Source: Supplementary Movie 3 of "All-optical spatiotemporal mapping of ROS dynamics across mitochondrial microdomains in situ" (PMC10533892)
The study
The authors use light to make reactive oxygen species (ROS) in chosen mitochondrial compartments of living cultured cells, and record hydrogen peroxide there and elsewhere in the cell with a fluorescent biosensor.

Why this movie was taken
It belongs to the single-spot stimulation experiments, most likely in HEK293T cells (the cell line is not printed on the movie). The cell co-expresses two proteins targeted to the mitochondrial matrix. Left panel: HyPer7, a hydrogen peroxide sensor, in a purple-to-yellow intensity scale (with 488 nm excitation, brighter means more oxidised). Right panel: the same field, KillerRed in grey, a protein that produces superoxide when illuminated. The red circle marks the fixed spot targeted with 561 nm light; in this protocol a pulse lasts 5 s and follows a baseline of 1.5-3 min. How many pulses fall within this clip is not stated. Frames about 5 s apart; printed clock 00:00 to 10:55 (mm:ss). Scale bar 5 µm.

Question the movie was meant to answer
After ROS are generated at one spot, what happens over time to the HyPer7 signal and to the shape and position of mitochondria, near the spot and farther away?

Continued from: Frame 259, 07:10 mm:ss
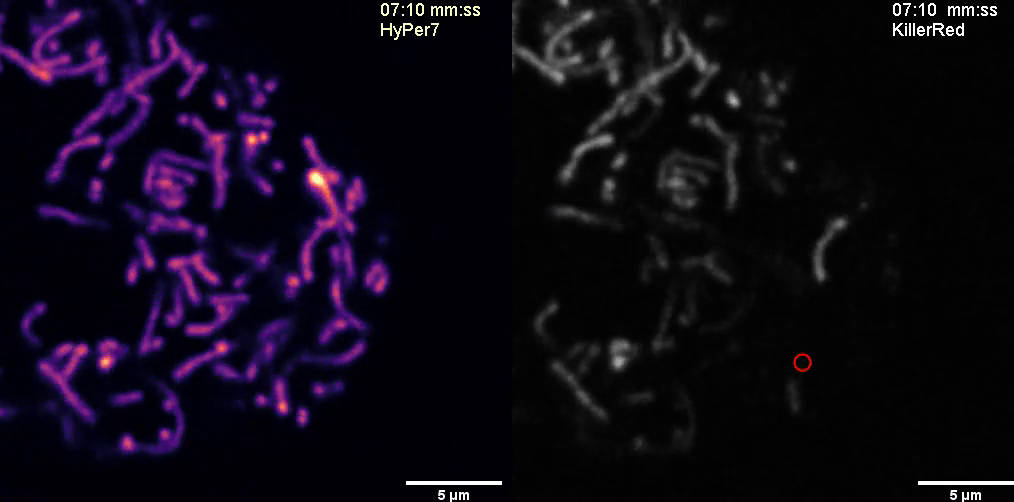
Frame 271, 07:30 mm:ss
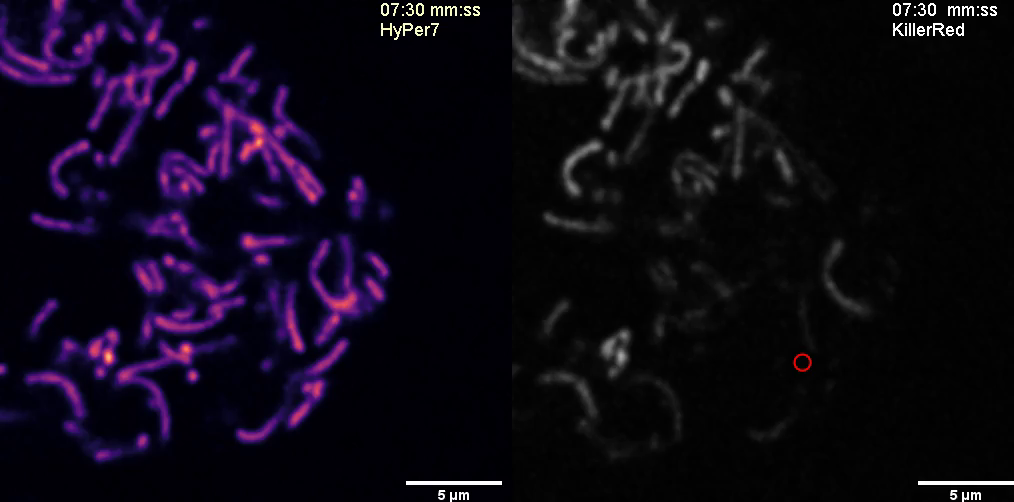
The hotspot on the cell edge unfolds and loses its peak. The HyPer7-bright bulb elongates by 07:15 and opens into side-by-side strands by 07:20, dimming as they separate; the authors' arrow marks this group again at 07:20-07:25, now about 11-12 µm from the target. The summed HyPer7 of the edge group changes little up to 07:25, so a folded organelle or overlapping tubules explain most of that brightness, and re-reduction need not be invoked for so abrupt a fall. The strands keep moderate HyPer7 and are almost KillerRed-poor, so these mitochondria were probably bleached by the earlier pulses. They carry that state away from the spot as they move.

The thin neck joining this group to the lower tubules parts by 07:25, through fission or loss of contact, and its upper end then meets the neighbouring bright dots. The KillerRed-rich rod lengthens into an arc and dims by 07:30. Stretching or fusion with a bleached partner could dilute it, but the arm it touches stays KillerRed-poor.

Just above the target, a compact HyPer7-bright group loosens into rods, one with faint residual KillerRed. The distant network shows no general HyPer7 rise.

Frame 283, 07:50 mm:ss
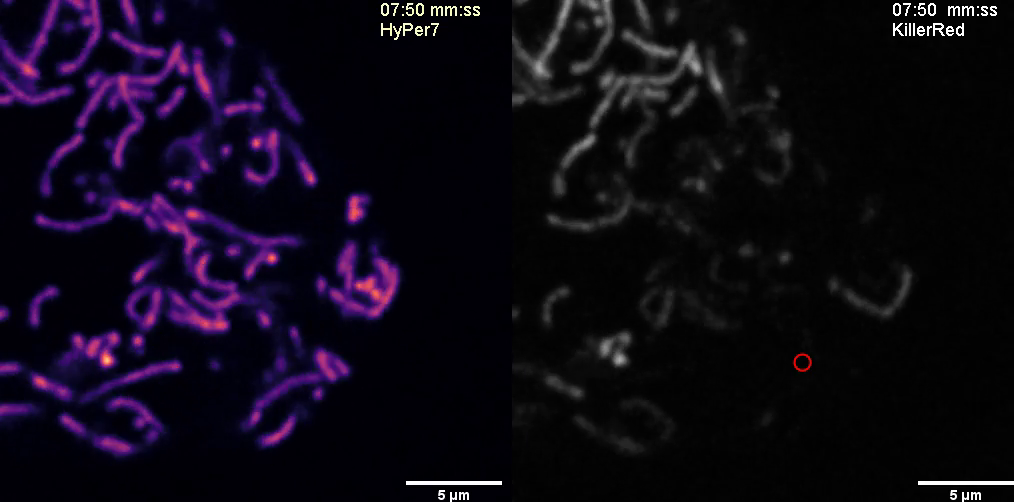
The hotspot group on the cell edge regathers, and HyPer7 rises again with crowding rather than with any sign of a new pulse. The KillerRed-rich arc slides outward beneath the group by 07:40 and bends into a cup by 07:50, while KillerRed-poor tubules bunch inside it. HyPer7 peaks in that bundle, so overlap is likely, although residual oxidation of bleached matrix may add to it. The arc still keeps much of its KillerRed, making the dilution by fusion I considered at 07:30 less likely.

Just above the target, two rods meet in a V by 07:35, then shorten into a compact bundle by 07:50. The faint KillerRed near the spot disappears, leaving little in-focus ROS source there.

Centrally, a rod with a HyPer7-bright head roughly doubles in length, and its head dims. Motor-driven stretching would spread the sensor along it, and joining a neighbour could add length. Nearby rods give way to a small loop with modest HyPer7. The distant network shows no general rise.

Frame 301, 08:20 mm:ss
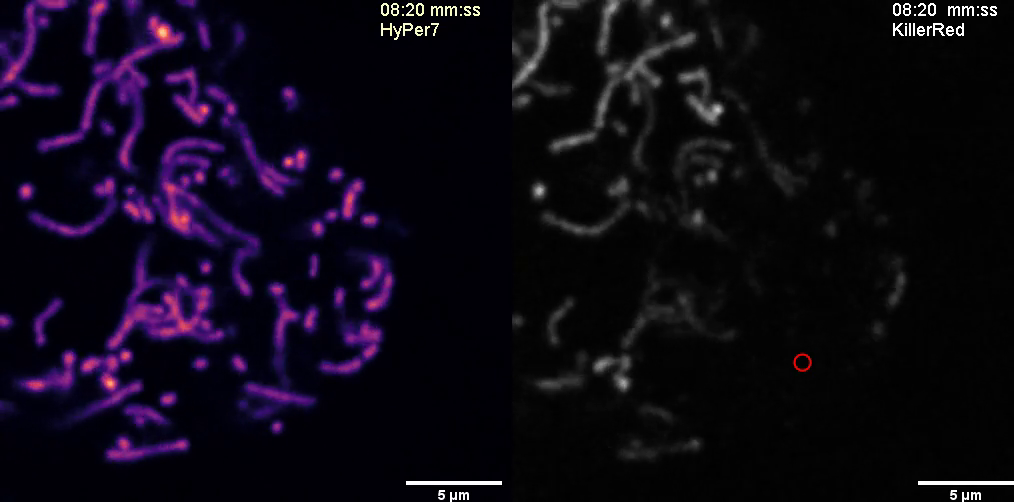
The crowded group on the cell edge disperses, and its HyPer7 peak goes with it, so overlap remains the better explanation than a new rise in peroxide. HyPer7 is highest in the bundle at 07:55, then falls as tubules unfold at 08:00-08:05 and give way to short rods and dots along the edge by 08:20. Fission may add fragments, but loosening is enough to release some. The KillerRed-rich arc shrinks to a dim, beaded segment; division, partial loss of focus or dilution by fusion could explain this, and no new pulse is marked.

Near the target, a KillerRed-poor branched tubule lengthens after 08:05 with moderate HyPer7. Centrally, a hook straightens and meets the tip of a long rod by 08:10, probably fusing, though matrix mixing cannot be tested in such bleached partners.

About 18 µm from the target, one compact mitochondrion becomes the cell's brightest by 08:15. A dim loop lies at its place at 08:05 and a round body at 08:10, so condensing or coming into focus explains the first brightening; from 08:10 to 08:15 HyPer7 rises further while KillerRed stays level, which fits oxidation better. Its KillerRed is well below that of its neighbours, so it may carry less of the protein, or may be a bleached mitochondrion that has travelled. Its neighbours do not follow, so peroxide has not visibly spread.

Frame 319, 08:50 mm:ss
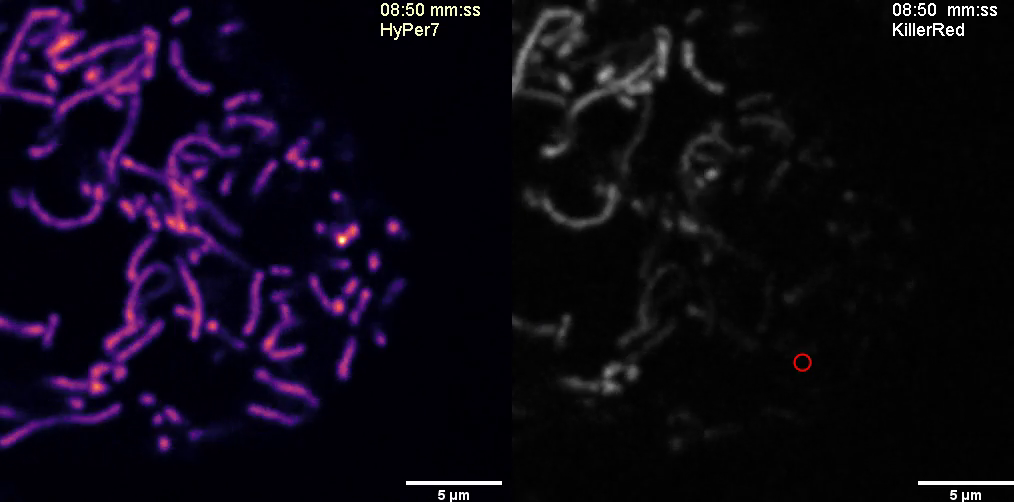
Oxidation far from the target remains plausible but isolated, and it moves with its organelle. The compact mitochondrion that brightened about 18 µm away, marked by the authors' arrow at 08:35-08:45, keeps high HyPer7 through about 5 µm of travel at roughly 0.15 µm/s, without approaching the target. It appears as the bright head of a KillerRed-poor mitochondrion among KillerRed-rich neighbours, so sensor density or overlap explains most of its signal poorly; only at 08:45, where KillerRed-rich dots meet it, does overlap probably add. HyPer7 is lower by 08:50, when the organelle is longer, so spreading of the sensor could do this. Low KillerRed leaves open that this is a bleached mitochondrion from nearer the spot; a delayed response and spontaneous oxidation are not excluded.

On the cell edge, about 7 µm from the spot, small KillerRed-poor mitochondria meet by 08:30 and form a compact body that becomes the cell's brightest point by 08:50. Fusion or overlap could concentrate HyPer7, with oxidation adding to it; no new pulse is marked.

Between these sites, a straight tubule bunches after 08:25 and gives way to arcs and rods, probably through fission, while the lower central tangle loosens into separate tubules with modest HyPer7.

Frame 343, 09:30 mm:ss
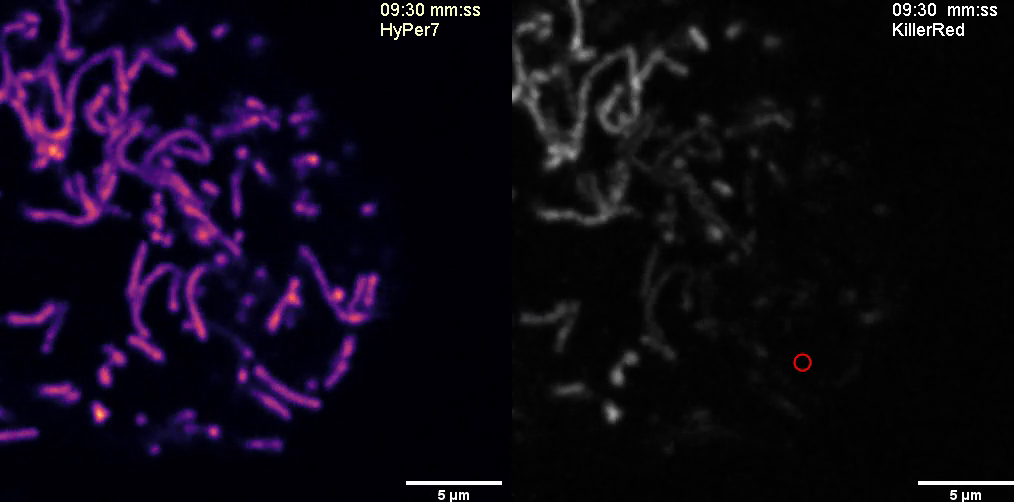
The isolated oxidation far from the target does not spread. The oxidised mitochondrion gives way to a longer, bent tubule by 09:00, and HyPer7 falls along it by 09:10 as the sensor spreads over more length. It touches KillerRed-rich tubules but stays KillerRed-poor, so contact without matrix sharing fits better than joining a neighbour. Where it meets the upper tubules, a new HyPer7 peak appears at 09:20-09:30. KillerRed is high at that junction too, so overlap explains it better than renewed oxidation.

On the cell edge, the compact body resolves into stacked dots at 08:55 and stays the cell's brightest point to 09:15, while moving about 2.6 µm up the edge, from 7 to 9 µm from the spot. Its HyPer7 then collapses between 09:15 and 09:20, leaving blurred and later small, moderate fragments. So abrupt a loss points to dispersal or loss of focus, not to peroxidases restoring a reduced matrix.

Beside the target, short mitochondria give way to longer, KillerRed-poor tubules: one runs into a hooked group, while others almost line the edge end to end. Fusion or stretching is plausible, showing that mitochondria near the hit remain dynamic rather than permanently fragmented. No new pulse is marked.

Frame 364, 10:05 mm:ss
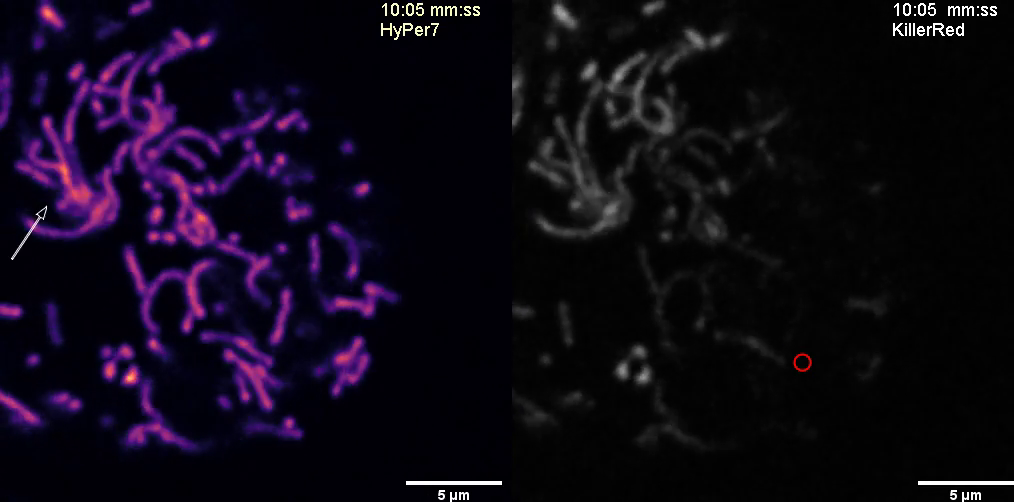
The distant upper tubules gather into a hub, and HyPer7 follows the crowding more than a clear new oxidation. The bright junction from 09:30 stays bright to 09:50, has moved about 2.5 µm by 10:00 and meets a curved tubule group; the authors' arrow marks it from 09:55, about 14-15 µm from the target. KillerRed is also dense there, and HyPer7 falls as the tubules fan apart by 10:05, so overlap explains much of it. A delayed matrix response remains possible, but the arms outside the hub do not follow.

Centrally, a tubule forms a ring by 09:35-09:50 that narrows to a compact body by 10:05. This resembles the earlier rings, and it gives little sign of lasting oxidation.

Beside the target, long edge tubules give way after 09:50 to a compact edge group and a bunch of short rods, through fission, retraction or overlap. The elongation I noted at 09:30 was therefore transient. Another tubule with faint KillerRed now reaches almost to the spot, but no new pulse is marked.

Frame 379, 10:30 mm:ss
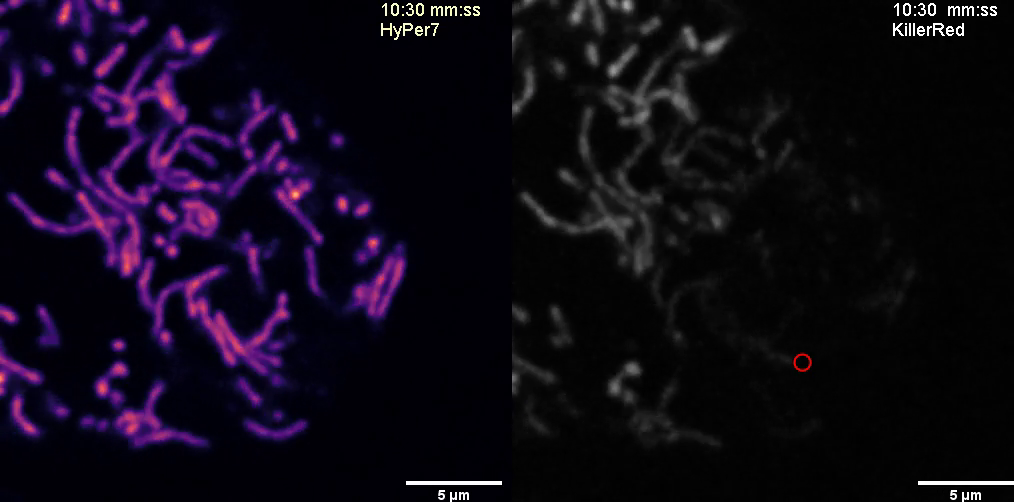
Mitochondria keep meeting and parting, and the only marked HyPer7 rise is brief and confined to one organelle. About 8 µm from the target, a compact, nearly KillerRed-free mitochondrion becomes the cell's brightest point by 10:15, then loses its peak as it opens into a V by 10:25. A short peroxide burst is possible, but folding fits at least as well. A smaller peak returns by 10:30, where a tubule's end reaches it.

Beside the target, two longer tubules meet the short rods by 10:20, making a branched structure, through fusion or contact. The edge groups converge by 10:10 and shift up the cell edge as near-parallel rods, leaving the target's outer side almost empty. Such movement shows that transport persists, though nothing identifies it as a response to ROS.

The distant hub spreads into separate tubules and its HyPer7 peak disappears, weakening the delayed response considered at 10:05. No new pulse is marked.

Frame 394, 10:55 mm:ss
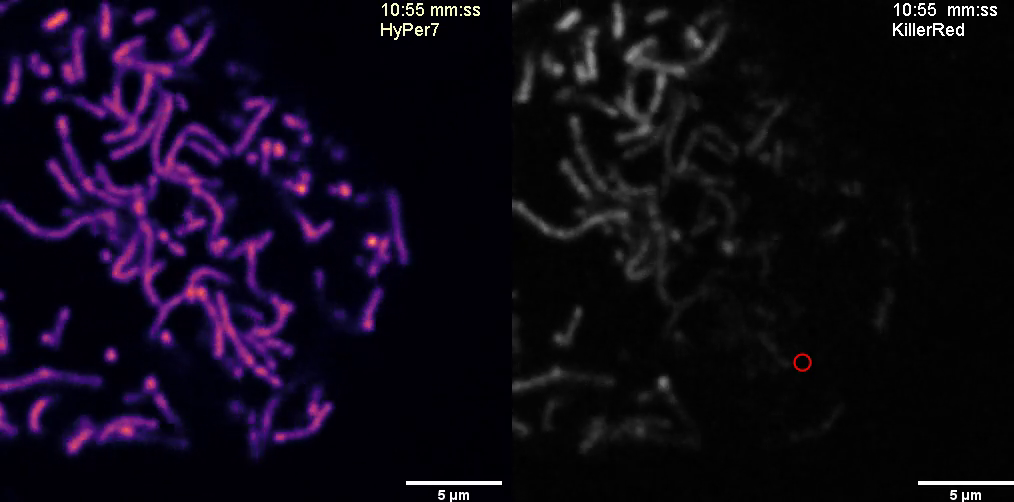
Five minutes after the second pulse, the mitochondria still show local remodelling without network-wide oxidation. About 7-8 µm from the target, the straight tubule shortens to a stub by 10:40, which meets a short rod to form a V by 10:50. Dots cluster near its former upper end. Fission may have released some, although part of the tubule may have left focus. Several dots have high HyPer7 and little KillerRed, so residual oxidation is possible, but compact shape could concentrate the sensor.

The near-parallel edge rods spread into an arc by 10:40, then part into a tubule, dots and a short rod. Centrally, the knot uncurls and by 10:45 lines up with a curved tubule, perhaps fusing.

Beside the target, crossing tubules fan out with moderate HyPer7, so the branched structure was at least partly overlap. KillerRed within 6 µm is still only about a tenth of its starting level, with no clear recovery since the pulse, while the distant network keeps about 60% despite slow bleaching by imaging. This suggests little net matrix exchange between the two regions despite constant contact. Fusion within each region remains possible. No third pulse is marked.

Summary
KillerRed makes superoxide in the mitochondrial matrix, superoxide dismutase converts it to hydrogen peroxide, and peroxidases with thioredoxin oppose HyPer7 oxidation. At 00:00 the matrix looks comparatively reduced, in a network of rods, dots, tubules and rings that is already moving.

Two pulses are marked, by 00:50 and 05:55. Each cuts KillerRed to about half at 3-6 µm from the nearly empty target circle and to two-thirds at 6-9 µm, but by a fifth or less farther away. The HyPer7 response is weak and patchy: at 3-6 µm the average changes by about 2% after the first pulse and 8% after the second. The clearest single case, the tip of an inner mitochondrion, is bright from 05:55 to 06:20 and moderate by 06:30.

Between 03:15 and 04:45 the mitochondria beside the target advance about 6 µm, past the spot. A HyPer7 hotspot up the cell edge (06:40-07:15) moves from about 6 to 10 µm away, then unfolds with its group's total signal almost unchanged, so overlap made most of its peak. One KillerRed-poor mitochondrion about 18 µm away brightens from 08:10 and travels about 5 µm by 08:50. At 10:55 tubules are abundant, the target region remains KillerRed-poor, and oxidation is not network-wide.

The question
The movie answers partly. Near the spot, probable oxidation is confined to a few organelles (00:55-01:10, 05:55-06:20). In another stimulated cell of this study, with the spot on mitochondria, HyPer7 near it jumped by about half within one frame and kept half of that rise for several minutes. The falls within seconds seen here therefore owe more to unfolding, focus or stretching than to re-reduction. Farther away, most mitochondria show no general rise.

HyPer7-bright, KillerRed-poor mitochondria do move (06:40-07:15, 08:10-08:50, 08:50-09:15), so motile oxidised organelles are plausible. But remodelling is as fast before the first pulse as after it, so this cell does not show that ROS caused it. The study's unstimulated cell also remodels and slowly loses KillerRed through imaging. Nearby mitochondria are neither arrested nor permanently fragmented, unlike neuronal mitochondria under sustained peroxide, whose transport is inhibited (PMC3407799). Single-excitation HyPer7 also rises with rounding and crowding, and organelles leave focus.

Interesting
Neighbouring mitochondria often touch without evening out KillerRed (01:35, 04:30-05:00, 07:05-07:50, 09:00-09:15). Contact without matrix protein sharing could confine damage, although pH flashes can cross such contacts (PMC3981180). I am fairly confident for these pairs. Photoactivating a matrix protein in one partner, with and without mitofusins or OPA1, would test it.

The distant HyPer7-bright mitochondrion carries less KillerRed than its neighbours (08:10-08:50). It may be a bleached organelle that travelled from nearer the spot, a spontaneous redox burst or a delayed response. I am moderately confident of oxidation, but not of its cause. Photoconvertible matrix tags, ratiometric HyPer7, a peroxide-insensitive mutant and a membrane-potential dye would separate these.

The outermost mitochondria lie about 4-5 µm farther out at 10:55 than at 00:00, with much of that shift between 02:45 and 04:35. Cell spreading, outward transport or focus drift could explain it; I have low confidence in any ROS link. Labelling the membrane and microtubules, taking z-stacks, and comparing cells without KillerRed would test it.

